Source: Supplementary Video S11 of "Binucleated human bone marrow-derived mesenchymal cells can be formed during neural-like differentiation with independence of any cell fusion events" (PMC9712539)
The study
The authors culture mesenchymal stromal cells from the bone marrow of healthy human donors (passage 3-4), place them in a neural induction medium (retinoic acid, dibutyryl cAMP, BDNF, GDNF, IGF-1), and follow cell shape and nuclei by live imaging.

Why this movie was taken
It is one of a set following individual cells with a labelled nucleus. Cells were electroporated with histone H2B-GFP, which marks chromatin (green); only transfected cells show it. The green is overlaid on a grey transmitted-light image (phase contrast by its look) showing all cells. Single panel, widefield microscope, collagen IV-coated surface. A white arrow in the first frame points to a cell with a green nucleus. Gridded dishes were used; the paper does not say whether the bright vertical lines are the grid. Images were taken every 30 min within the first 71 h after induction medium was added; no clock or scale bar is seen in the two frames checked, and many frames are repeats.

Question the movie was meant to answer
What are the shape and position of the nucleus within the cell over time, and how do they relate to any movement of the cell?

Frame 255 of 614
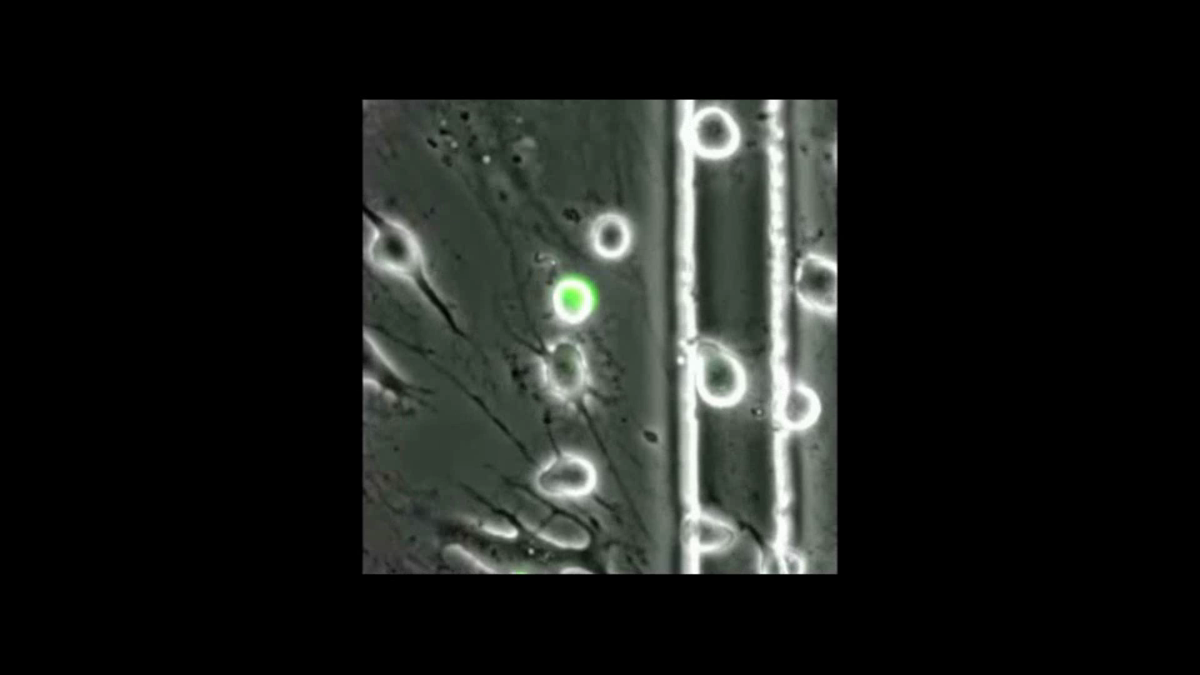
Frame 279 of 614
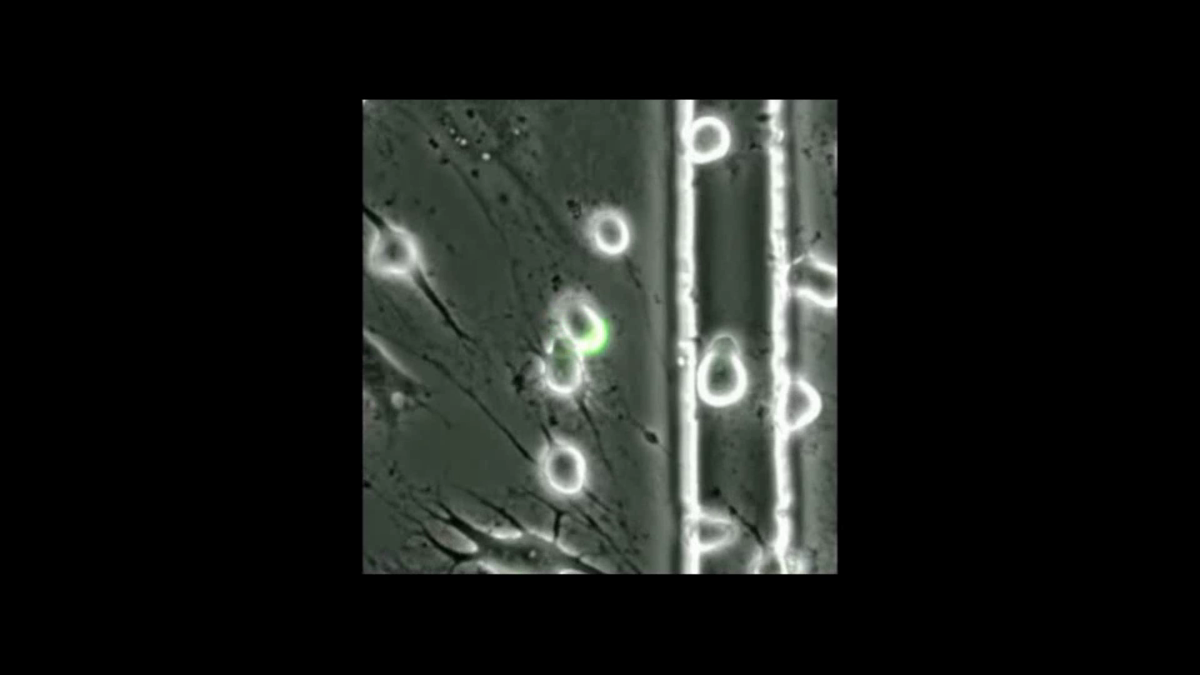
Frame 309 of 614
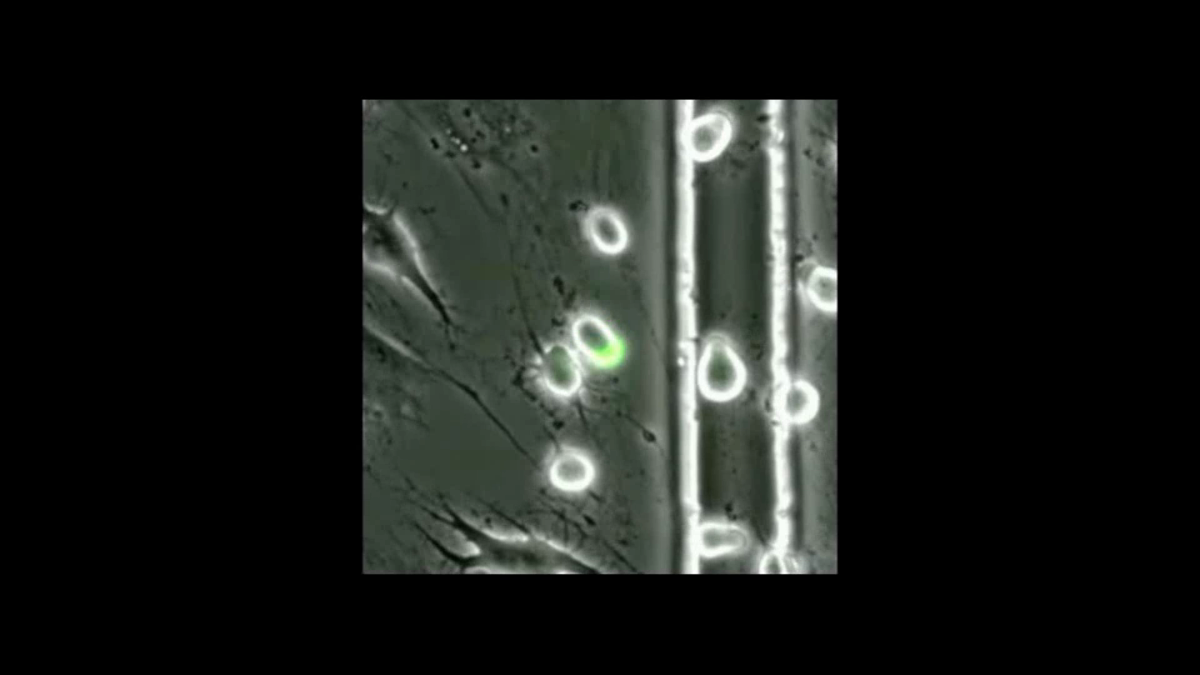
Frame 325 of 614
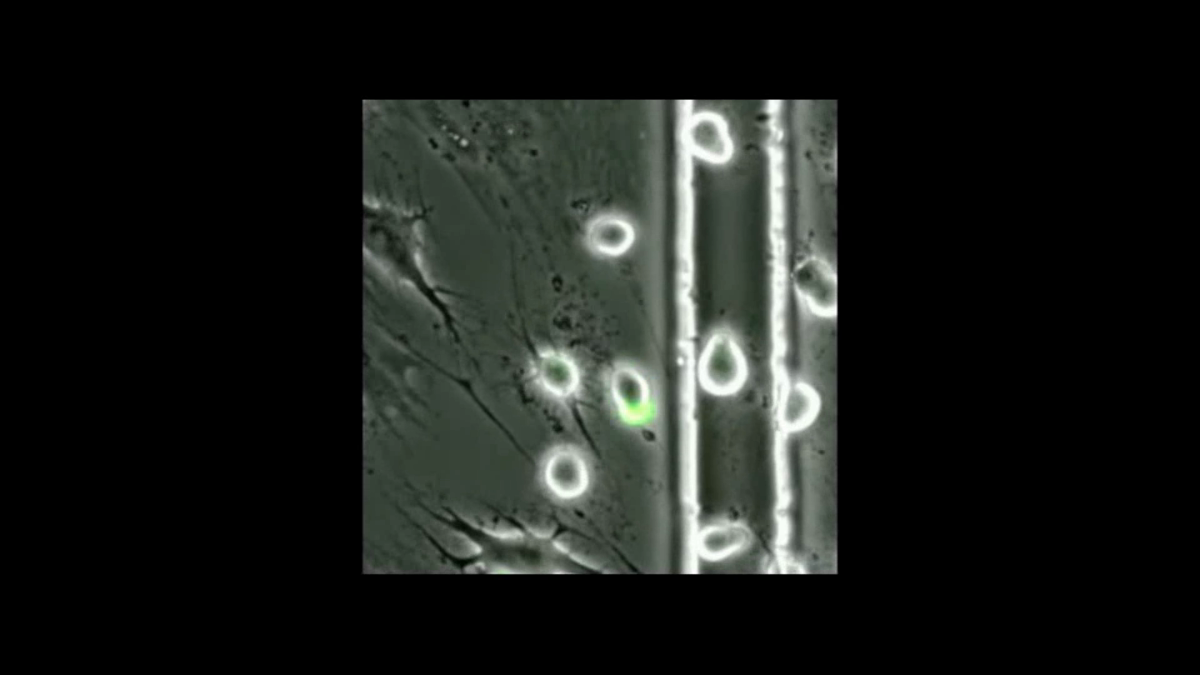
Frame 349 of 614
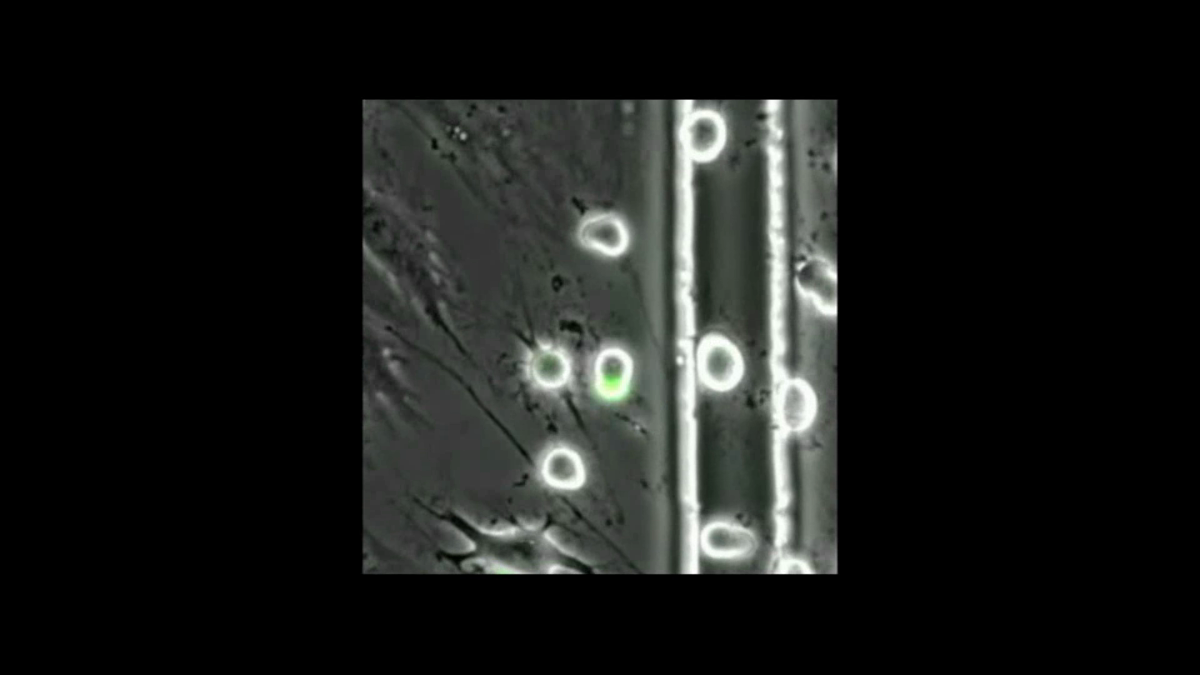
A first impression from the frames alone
A neighbour's probable nucleus changes position around the cell while its anchored strands stay in place. Seen: the fringed neighbour carries a faintly tinted oval at its upper end (about 244-313). The oval is central in the round body (325-348), forms a lobe on the lower side (379-400), bulges at lower right (417), then upper right (433-487), and lies inside the narrowed body again (504-509). Over the same period the radial fringe and the main strands toward the cell below keep roughly the same directions. When the cell flattens at 591 it shows an oval nucleus with one nucleolus and a similar tint, so the lobe is probably the nucleus. Inference: fixed strands act as fiducials, which the marked cell lacks, so repositioning here is hard to explain by rolling of the whole cell. This is the movie's best evidence for nuclear movement inside a rounded cell. The notes treat the lobe only piecemeal.

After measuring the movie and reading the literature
A nucleus changes sides in an anchored cell
In one rounded human stromal cell held by fixed strands, the faintly labelled nucleus moved from the bottom to the top of the cell in about two and a half hours while the strands kept their directions, so turning of the whole anchored cell does not explain it; the same group published this argument for other cells in 2024.

When marrow stromal cells are put in neural induction medium they round up. A nucleus that seems to wander in such a cell may be moving inside it, or the cell may be turning. The marked cell here lacks fixed landmarks. Its neighbour has them: dark strands and a radial fringe.

Two limits come first. No membrane or cytoplasmic label exists, so an upper cell body pivoting over fixed fibres cannot be excluded. And the path is unresolved: with the centre moved within plausible bounds, the tint turns counter-clockwise for 18 of 25 centres and clockwise for 7, and in transit it passes close to the centre. The bulge seen at lower right at 417 is not the tinted part. So 'around the cell' is not shown; 'from one side to the other' is.

That much is firm for this one cell. At its bottom and top positions the lobe is greener than the stranded core and than two unlabelled rounded cells (14-17.5 against 4-10 and 0-6). Between frames 409 and 449, about 2.5 h, the tint moves 40 px, while three strands change by 3 degrees and the fringe by at most 3 degrees at each of five steps. Some other ring comparisons gave large turns, all at low correlation, and the ring test misjudged a synthetic turn between images; I rely on it only for those steps. When the cell flattens, a single tinted nucleus with a nucleolus-like spot appears. Rotation of the whole anchored cell is unlikely.

Like behaviour appears with bright nuclei in 2 of 4 other movies opened, one cell measured in each. In S8 the nucleus makes more than a full turn while the tracked strand stays within 180-218 degrees; in S7 the nuclear lobe swings about 100 degrees while the strand is steady, then drifts the opposite way. In S14 the nucleus stays on one side once neurites form; S10 was not informative. The nucleus did not point to the bright neighbour.

The source paper reports nuclei moving within intermediate cells and raising protrusions, and prints this neighbour in Fig 7b without comment. The argument from fixed projections against cell rotation was published by the same group in 2024 (PMC10848534). What remains new is one more cell with angles measured. Cause and mechanism are untested. The finding is real and its main inference holds, but it is already known.

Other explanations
1. Whole anchored cell rotates: against, strands and fringe stay through the transit. The large ring fits listed above are low-correlation and are not matched by the strand tracks. About 3%.
2. Upper cell body pivots over fixed retraction fibres, carrying the nucleus: strands mark only attachment, so this is not excluded; against, the dark stranded core stays in place after 425 (by eye before that). About 8%.
3. The lobe is an empty bleb or several unrelated blebs: against, green follows it at 379-401 and 463-495; for, the 417 bulge is not tinted. About 2%.
4. Colour spill, codec lag or phase tint: spill is real at 271-301 and 363; against, unlabelled cells lack the tint, and at 379-409 the marked cell lies to the right while the tint is at the bottom. About 2%.
5. Nucleus is drawn to the marked neighbour (a cause, not an alternative to movement): not supported, mean angular difference 93 degrees, 12% of 33 sampled images within 45 degrees; these lobe angles also depend on the chosen centre.

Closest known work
PMC10848534 (opened; same group, 2024): same cells, label and induction. States that 'changes in nuclear positioning are not attributable to the cell body undergoing rotation or attempted migration', since nuclei change positions 'while cell body projections remain in the same cell positions' (Fig S3, Movies S4-S6; images not seen). Same phenomenon and same fixed-landmark argument. Left as new: this individual cell and its angle measurements, nothing conceptual.
PMC9712539 (source, opened): same phenomenon in other cells, without the landmark argument.
PMC3972233 (not opened, abstract only): nuclear oscillation in glioma cells on patterns; different cells and geometry.

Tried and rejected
'The nucleus circles the margin counter-clockwise' was dropped: the sense reverses for 7 of 25 centres. Body-outline centroid as reference was distorted by the lobe and the marked cell. Frames 271-301, 363 and 563 were contaminated by the marked cell; a check masks it. Long-gap ring correlations were ambiguous. Core tracking failed before 425. Attraction to the marked neighbour was not supported (some transit angles entered by eye). Searches for nuclear rotation elsewhere found little of relevance.

